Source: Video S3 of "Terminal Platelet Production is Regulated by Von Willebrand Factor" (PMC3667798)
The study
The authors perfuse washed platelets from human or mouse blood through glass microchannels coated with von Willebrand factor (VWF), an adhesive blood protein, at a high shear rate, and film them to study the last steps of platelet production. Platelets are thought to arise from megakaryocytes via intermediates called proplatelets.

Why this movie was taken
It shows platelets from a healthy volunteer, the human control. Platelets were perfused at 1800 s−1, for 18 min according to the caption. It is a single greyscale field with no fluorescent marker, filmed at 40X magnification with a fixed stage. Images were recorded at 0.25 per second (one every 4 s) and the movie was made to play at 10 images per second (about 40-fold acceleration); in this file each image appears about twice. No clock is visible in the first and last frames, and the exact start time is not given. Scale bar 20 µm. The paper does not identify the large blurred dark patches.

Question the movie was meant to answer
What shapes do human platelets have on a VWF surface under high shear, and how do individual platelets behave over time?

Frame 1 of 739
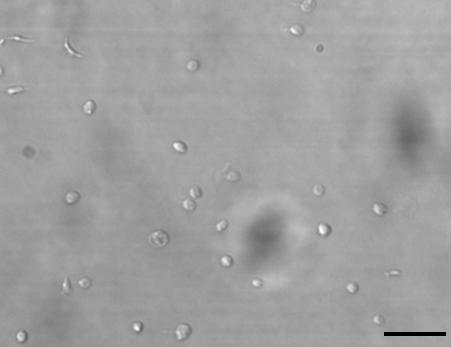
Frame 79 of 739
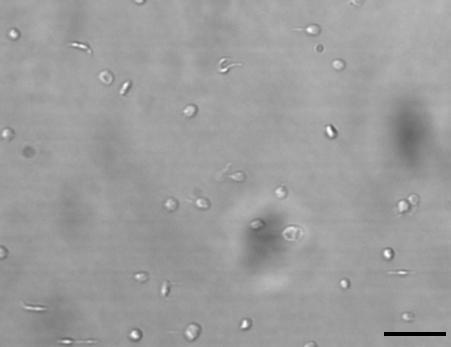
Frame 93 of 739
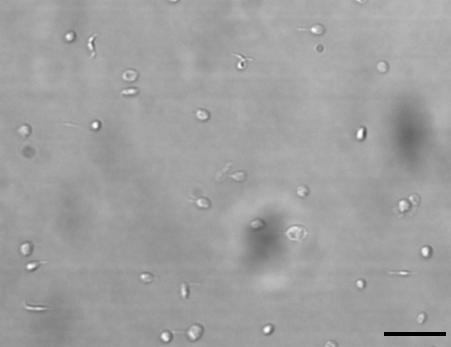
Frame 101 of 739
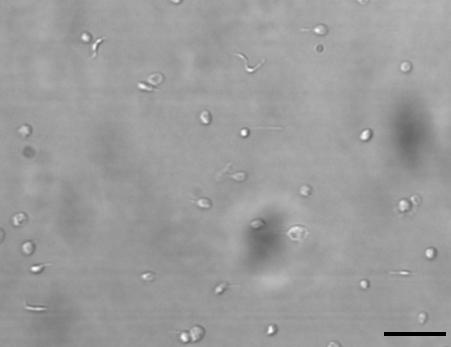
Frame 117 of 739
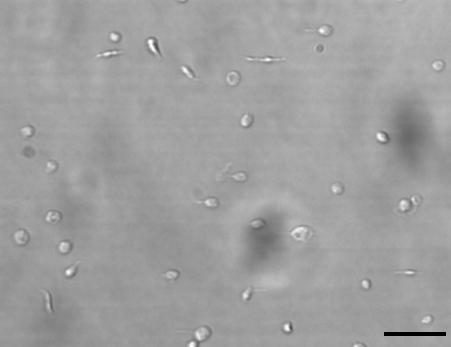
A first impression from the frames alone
One slender platelet can probably be followed through the whole film, slender throughout, neither lengthening nor dividing. Linking sheet positions, the bent spindle of frame 1 appears to become the knobbly rod (117), the crosswise rod (159-203, 254-296), the flow-aligned rod (317-338, 401-443), the bent neighbour of the oval disc (483-505), the long curved cell (549-693) and the final straight strand (739). It advances roughly 70 µm, stays near 9-11 µm long, and bends and straightens several times. The notes treat these as several cells. If it is one cell, its slender form outlasts the whole perfusion without rounding or fission, so the shape is a stable state that drag bends but does not create. From other work, circulating preplatelets and proplatelets can interconvert with discs and barbells; this cell shows no such conversion here.

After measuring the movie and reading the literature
Slender platelets stay slender throughout flow
One long, thin human platelet can be followed without a break through the whole film as it is dragged about 74 µm, bending and flipping but never rounding up or splitting, and five other slender cells in the same film also stay slender while they are followed.

Against the finding first: the target is not shown to keep a constant length, and whether drag created its form cannot be tested, because it was slender on arrival and no flow-off or unflowed state was filmed.

A healthy-donor platelet that is slender in frame 1 can be followed to frame 739. I viewed it in nearly every kept image. The feared gaps are not gaps: at 338-391 it bends, touches a small disc and pivots, and at 443-483 it makes three quick turns. Overlap with another slender cell early on does not swap them. The largest step between consecutive clean images is 3.7 µm against a median of 0.15 µm; net advance is 74 µm, with 11 recorded turns above 25 degrees. It never rounds, shows a disc face or divides, and it is nearly twice a disc's width.

Its median contour length goes from 6.8 to 8.1 µm at one threshold and 7.6 to 8.6 µm at another. Near-flow-aligned dwells agree at a low cut, but at higher cuts early and late dwells overlap. Discs do not grow. The gain is small, could be partly a trailing tail or shading, and is not general: none of five other slender cells shows it, and A, C and E read slightly shorter at the end. The first reader's 9-11 µm exceeds most of my values.

Those five cells, sampled at 30 images each, all stay slender while followed, with no division seen. With the target that is 6 of 6 in one film from one donor. One folds into hairpins and rings and reopens. The seen part is therefore durability and reversible bending. Untested are the cause of the form, what holds it, and what anchors it. Tubulin staining along slender curved mouse cells in Fig 2D makes a microtubule bundle plausible, no more. The two mouse films gave only stretches of a minute or less.

The authors print this cell at frame 495 in Fig 7B and describe the knotting of its neighbour, but give no track, lifetime or length. Hyper-stable circulating preplatelets are reported in Crlf3-deficient mice. What is new is a live single-cell record in normal human platelets: a new case of a known kind.

Timing: the mouse films' clocks advance about 1.3 s per frame, not 4 s, which fits the caption's 18 min for this film (inference). The useful point is cautionary: slender shape in one frame is no sign of imminent fission, and a coiled cell can briefly resemble a disc.

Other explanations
1. Several cells stitched together. Against: continuous track. Probability 0.02.
2. A disc seen edge-on. For: a neighbouring oval ring does turn into a short rod (479, 511). Against: the target shows no face in 370 images, is 7-9 µm long against about 4.6 µm discs, and bends into crescents. 0.02.
3. Apparent lengthening is optical (shading depends on orientation or roll). For: cross-flow dwells read short (6.0-6.3 µm at 241-285), late dwells partly overlap early ones at higher cuts, other cells do not lengthen. Against: gain at low cut in near-flow-aligned dwells; discs stable. 0.4.
4. Lengthening is mainly a thin membrane tail drawn from the upstream end. For: faint left tail at 687-707. Against: bead peaks look further apart by 411-421 in the axis profile. 0.3.
5. A proplatelet before a fission that falls outside the film. For: late beaded form (695-739), fission claimed in Video S1 caption. Against: no neck progresses here, 0 of 6 cells divide. Cannot be excluded after the last frame.

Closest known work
Nearest: PMC3667798 (source, opened): same film, same cell as a still, and folding and unfolding described for a neighbour. Left as new: the unbroken whole-film track, absence of rounding or division in 6 of 6 followed cells, and the length record.
PMC7614665 (passages opened): circulating preplatelets as shafts, barbells or beads on a string, abundant and called hyper-stable in Crlf3-/- mice, rarely seen in control mouse smears. Same: long-lived elongated forms. Differs: mutant mouse blood, imaged on smears and by flow cytometry, not live tracking on VWF.
PMC6678703 (keyword search inside it): no matching passage.
PMC3003328: not in the open collection; disc-barbell interconversion is therefore a recalled lead, unchecked.
Searches 22-24, 26-29, 35, 38 showed no paper tracking a slender platelet on VWF; they match titles and abstracts of open papers only.

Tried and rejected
Nearest-neighbour tracking hopped between cells. Automated linking in three movies included merged pairs and the scale-bar label, so its ratios (0.99, 1.05, 0.89) are not evidence; they showed no general lengthening either. No two consecutive kept images are identical (smallest mean difference 1.78). A dwell average across a flip gave a doubled cell (465-467), ignored. Contact images (e.g. 485-493) merged with the neighbour and were excluded. Testing whether lengthening repeats came out negative: 0 of 5 other slender cells (four with usable masks). The knotting cell's masks broke on its thin arms.

